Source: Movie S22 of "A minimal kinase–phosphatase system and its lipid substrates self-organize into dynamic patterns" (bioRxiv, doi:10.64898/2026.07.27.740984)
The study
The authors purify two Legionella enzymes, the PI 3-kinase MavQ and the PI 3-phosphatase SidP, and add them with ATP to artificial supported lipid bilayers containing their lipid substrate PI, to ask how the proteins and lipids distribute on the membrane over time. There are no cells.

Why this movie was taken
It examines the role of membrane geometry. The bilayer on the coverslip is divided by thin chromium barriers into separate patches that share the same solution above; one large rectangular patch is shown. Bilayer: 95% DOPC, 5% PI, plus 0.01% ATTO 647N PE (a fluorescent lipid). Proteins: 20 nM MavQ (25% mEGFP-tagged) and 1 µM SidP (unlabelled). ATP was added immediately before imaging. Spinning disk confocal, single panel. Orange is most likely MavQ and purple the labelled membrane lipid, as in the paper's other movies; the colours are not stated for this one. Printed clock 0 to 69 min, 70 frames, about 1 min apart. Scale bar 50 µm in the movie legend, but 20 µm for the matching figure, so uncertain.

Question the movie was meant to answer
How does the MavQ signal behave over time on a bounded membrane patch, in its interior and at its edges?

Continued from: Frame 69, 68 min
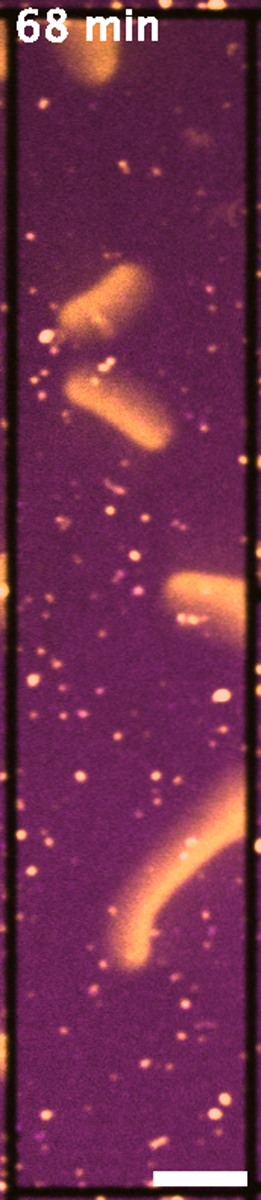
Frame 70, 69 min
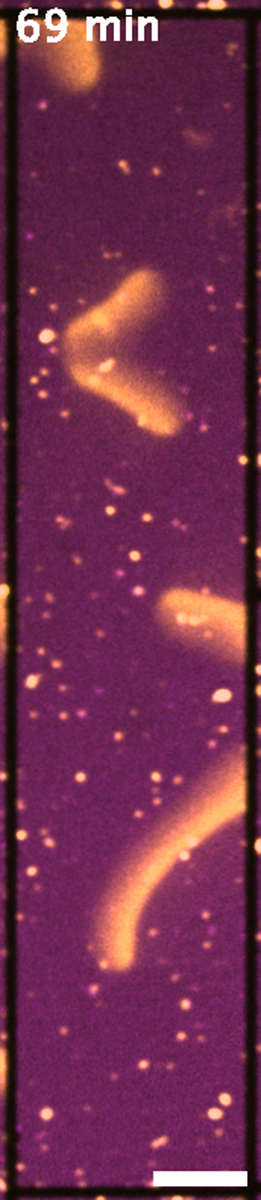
The two MavQ bands that left the wall now fuse entirely within the interior, taking the count from five to four. Their nearer ends are separate at 68 min, and by 69 a dimmer bridge of MavQ joins them into a V with one continuous abrupt rear toward the wall and haze in its crook. Probably their PI3P zones overlapped first at these closest ends, and the pooled product recruited MavQ into the gap. The V opens onto MavQ-poor membrane, so it may move inward, although an earlier interior fusion divided again.

The descending wall band keeps its wall end ahead but has not detached. The lowest band still lengthens inward, and the short-barrier domain nears its corner.

After 69 min the domains are still bright and moving, so ATP probably still drives the cycle. Across the movie, barriers guide, split, release or trap MavQ waves, while the interior lets them travel, fuse and divide.

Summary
MavQ turns PI into PI3P using ATP, and SidP reverses this. In earlier work MavQ bound PI3P and associated with SidP, so local positive feedback followed by delayed removal probably drives the pattern, though of the reacting components only MavQ is visible here. MavQ is already in about ten domains at 0 min, most against one long barrier. They increase to about fifteen by 4–5 min as MavQ cover rises from about 6% to 11% of the patch, then stays near 8–15%. By 4 min they are travelling waves with a diffuse front and an abrupt rear, moving past largely stationary puncta. From 5 to 16 min collisions fuse domains, and several leave the wall. From 16 to 21 min wall arrivals and collisions split them, giving nine. Merging and trapping then cut the count to five by 32–34 min, with a corner block dying by 34. Division raises it to eight by 41 min. Further fusion, turning and corner deaths follow, including a strip lost by 52 min and a remnant by 65. Four domains, including long bands and a newly fused V, remain bright at 69 min, so ATP probably still drives the cycle.

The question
The movie answers the behavioural question clearly and the mechanism only partly. In the interior, MavQ domains travel diffuse side first, lengthen, fuse and sometimes divide (9–16 and 68–69 min). At edges, most early domains sit against a barrier (0–4 min). Arriving fronts spread along the wall and are cut in two (14–20, 56–58 and 60–61 min), slanted ones turn one way (23–27 min), and wall-bound domains can detach with or without collision (5–8, 22–23 and 65–66 min). Corners can be rounded (13–16 and 62–66 min) or fatal (32–34 and 61–65 min). Blocked lipid diffusion could explain this, but PI3P and SidP are unseen, and one patch cannot separate geometry from chance or from altered membrane beside chromium.

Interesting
First, MavQ waves fuse head-on, then often re-form or leave sideways, much as they behave at a wall, whereas excitation pulses usually annihilate (PMC4639791). A barrier may act like a mirror-image wave. The behaviour is clear, the cause moderately likely. In the study's movies without barriers, at matched MavQ signal the PI3P probe is stronger at advancing than at retreating edges, and SidP is modestly stronger at retreating ones, except where MavQ is densest. That supports a PI3P-rich front and, more weakly, a SidP-rich rear. Test by imaging both during collisions, and by varying wall angle.

Second, domains change from numerous and compact to fewer, longer bands, and after the first minutes new ones appear only by division. Because total cover stays within a narrow range while the count swings, MavQ may be redistributed within a limited load. This could be natural coarsening, or slow drift in ATP, PI or bound enzyme. The trend is fairly clear, though the count fluctuates; the cause is uncertain. Test with ATP regeneration, replicate patches of different widths, and longer recordings.

Third, band ends at walls often gain on free tips, perhaps because PI3P leaks sideways at tips. Confidence is low to moderate: one free bar widened as it advanced (37 min), and one wall end of the spanning band only kept pace with its middle (37–47 min) while the end closing a narrow pocket went faster. The angle of front to wall may matter more than contact itself. Test by measuring end speeds against wall angle and lipid diffusion rate, and with lipid-permeable barriers.

